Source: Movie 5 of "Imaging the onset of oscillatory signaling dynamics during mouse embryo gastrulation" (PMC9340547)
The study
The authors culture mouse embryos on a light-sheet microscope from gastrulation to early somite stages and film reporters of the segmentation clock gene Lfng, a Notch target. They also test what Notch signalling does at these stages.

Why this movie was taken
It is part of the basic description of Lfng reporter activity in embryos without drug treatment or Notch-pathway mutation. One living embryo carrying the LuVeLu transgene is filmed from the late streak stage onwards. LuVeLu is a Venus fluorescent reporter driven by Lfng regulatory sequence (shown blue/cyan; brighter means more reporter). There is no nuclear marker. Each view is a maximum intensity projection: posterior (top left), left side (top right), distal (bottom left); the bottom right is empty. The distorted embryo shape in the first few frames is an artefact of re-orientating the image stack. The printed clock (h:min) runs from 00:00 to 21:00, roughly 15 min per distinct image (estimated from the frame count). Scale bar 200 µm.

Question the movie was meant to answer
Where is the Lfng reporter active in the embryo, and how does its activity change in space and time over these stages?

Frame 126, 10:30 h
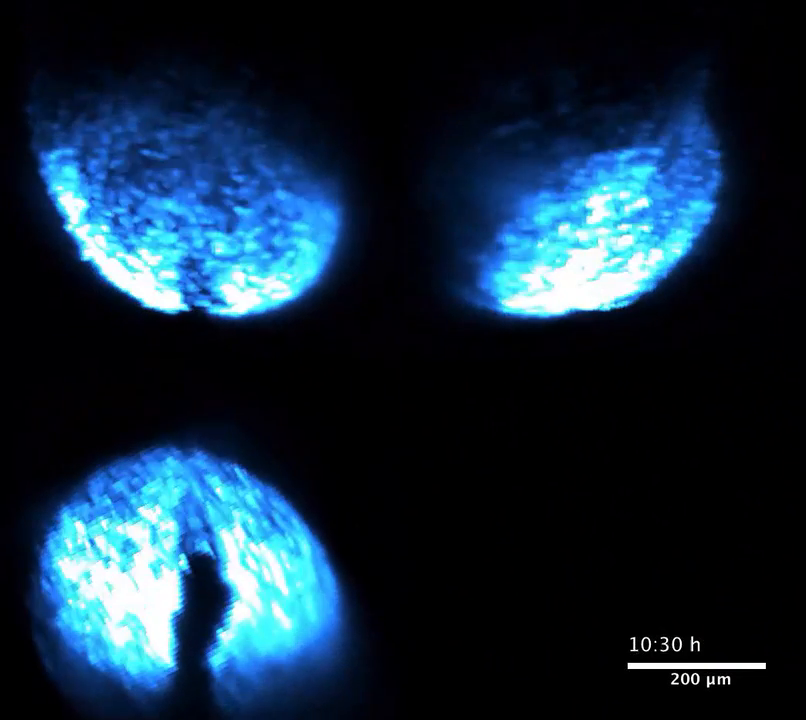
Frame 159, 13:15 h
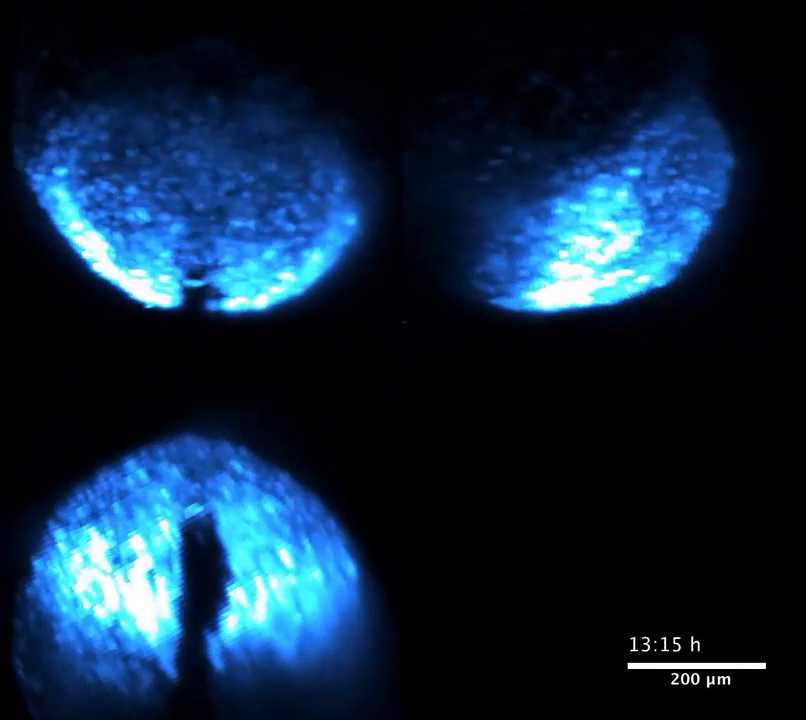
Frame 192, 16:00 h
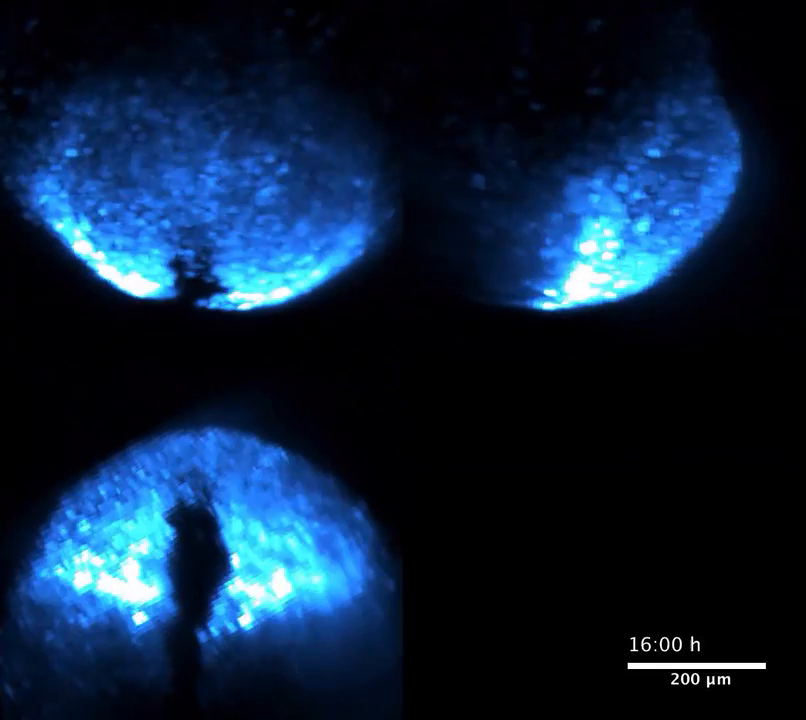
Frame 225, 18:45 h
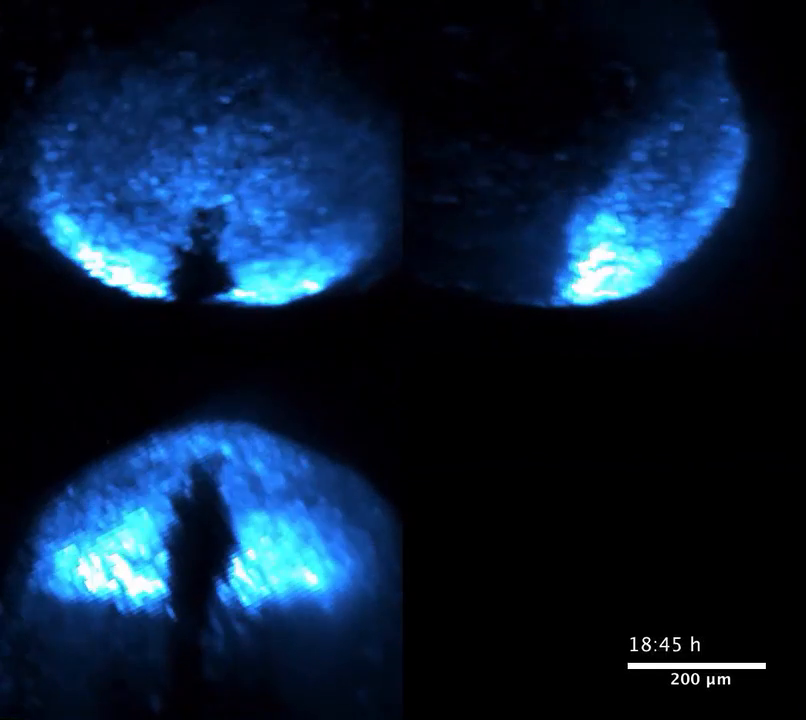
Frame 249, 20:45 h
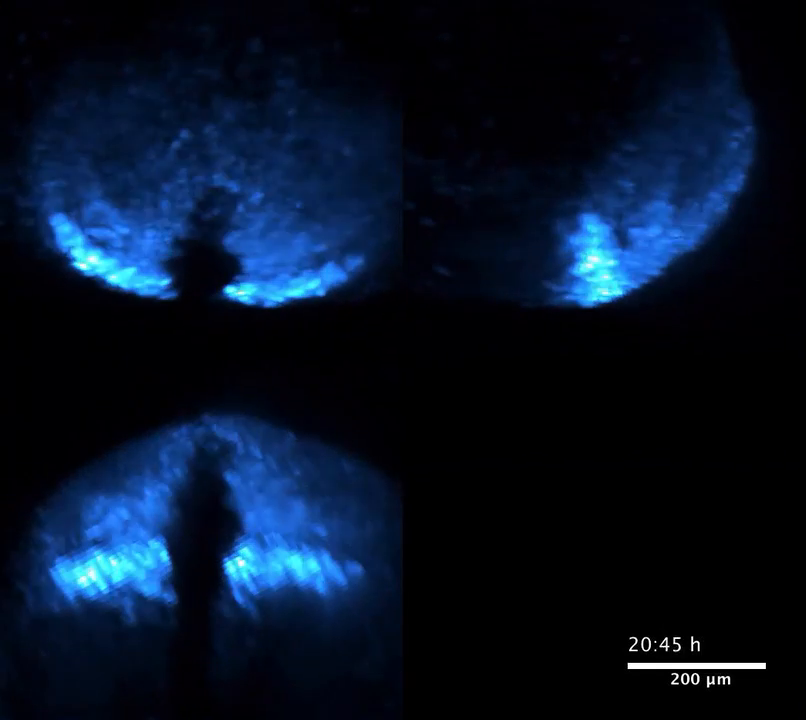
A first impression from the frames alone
A nearly synchronous first cycle becomes travelling waves that take longer to cross the tissue. Seen: the lag from streak to anterior mesoderm is about 20 min near 10:00, up to an hour near 13:00, and longer for the third and fourth waves; the fourth crest moves at about half the projected speed of the third. Known: in established presomitic mesoderm, waves slow toward the front. Inference: the movie may catch the phase gradient being built as mesoderm ages and its cells slow. Axis lengthening or foreshortening on a curved surface could exaggerate the change.

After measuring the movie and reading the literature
Nearly synchronous clock pulses become slow travelling waves
In a gastrulating mouse embryo, the first pulse of a clock gene reaches the young mesoderm almost at once and later pulses lag further and further behind toward the front, a change the source paper already measures and attributes to slower oscillation at the front.

Two tests that the first reader's interpretation needs cannot be run here: cells are not tracked, and time since ingression is unknown. What follows concerns tissue, in two readable embryos.

In this embryo the clock starts almost in step. Along the curved side view, the first LuVeLu crest reaches anterior flank mesoderm, 160 µm away, 22 minutes after streakward mesoderm. Crests two and three take 56 and 55 minutes, and the fourth two hours; the troughs climb too. The rise appears in 12 of 12 band pairs in the distal view and 6 of 6 in the posterior view, on both flanks, significantly in 15 of 18. These share one embryo. A second control, Movie 12, shows it on 2 of 2 flanks.

Some measurements cut against the wording. The first lag is 37-48 minutes on the left flank in distal view, so 'nearly synchronous' is approximate. The third wave is not slower than the second on the side view. The fourth is half as fast as the third on the side view, but only 1.25-1.9 times slower in the distal view. Three of five other movies were unreadable with my simple path, and the Hes7 mutant is a weak negative.

Constant-lag artificial waves, clipped or not, came back constant, so display scaling is not the cause. I withdraw an earlier argument from constant outline length, because the angular window was fixed; the better evidence is rising lag at fixed separation in three projections.

The likeliest explanation is a phase wave: regions with different periods drift apart. Anterior crests return every 174 minutes on average and streakward ones every 143, from three and four intervals in one embryo. That a cell-level period gradient causes this is inferred; flow probably adds to late lags, and coupling is not excluded. Slowing with cell age is untested: streakward intervals show no trend.

I read the paper's opening beside my kymograph setup, so I was not fully blind. The paper reports this result in its abstract. Figure 5 gives wave number 0.16 rising to 1.09, and 133 against 153 minutes, in five embryos; Figure S8 shows straight stripes becoming curved; Figure 2F, linked to this movie, and Figure 4D show increasing tilt; Figure S6 adds three embryos per condition. The nearest other work I opened is a zebrafish cell-intrinsic timer and a theory without a frequency gradient.

Verdict: real and well seen, but already a headline of the source. Only the cell-age question remains, and it needs tracked reporter cells.

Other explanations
1) Foreshortening or lengthening, about 7%: lag rises at fixed arc separation and in three projections, and the paper finds phase slope per length rising. Correction to my first draft: my constant 554-567 µm arc covers a fixed angular window, so it shows a stable outline, not that tissue did not stretch.
2) Saturation, bleaching or detrending, about 3%: synthetic constant-lag waves, clipped or not, returned constant lag; only the earliest anterior events shifted by about 10 min.
3) Cell flow: a likely modifier; cells move 0.1-0.3 µm/min in the paper's reference tracks against about 1.3 µm/min for crest 4.
4) Coupling-driven twisted states or self-organised phase waves: about 10%, not excluded.
5) Ageing timer versus positional gradient: a variant of the best explanation, not separable here; streakward intervals show no trend and anterior intervals number three.

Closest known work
PMC9340547 (source, opened): same phenomenon, reporter, stage and explanation, n=5 embryos; spatial gradient, not cell age. PMC11643631 (opened, passages): zebrafish PSM cells slow by a cell-autonomous timer starting at tailbud exit; resembles the ageing idea, but another species and stage. PMC11165719 (opened, passages): theory with phase waves lacking a global frequency gradient; a rival. PMC5497808 (abstract only): wave theory in established segmenting tissue. Left as new: nothing measured here; only the untested cell-age question.

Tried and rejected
Saturation and detrending, by synthetic waves; single-view artefact, by distal and posterior views on both flanks; depth, by four strips, two of them incomplete. Cycle tracing in Movies 6, 7, 9 and 10 failed from noise and brightness steps, so it counts as unreadable, not absent. The first distal-view printout was cut and was rerun. The automatic tracer lost crest 4 beyond 240 µm; band peaks replaced it. Constant arc length as proof against stretching: withdrawn.

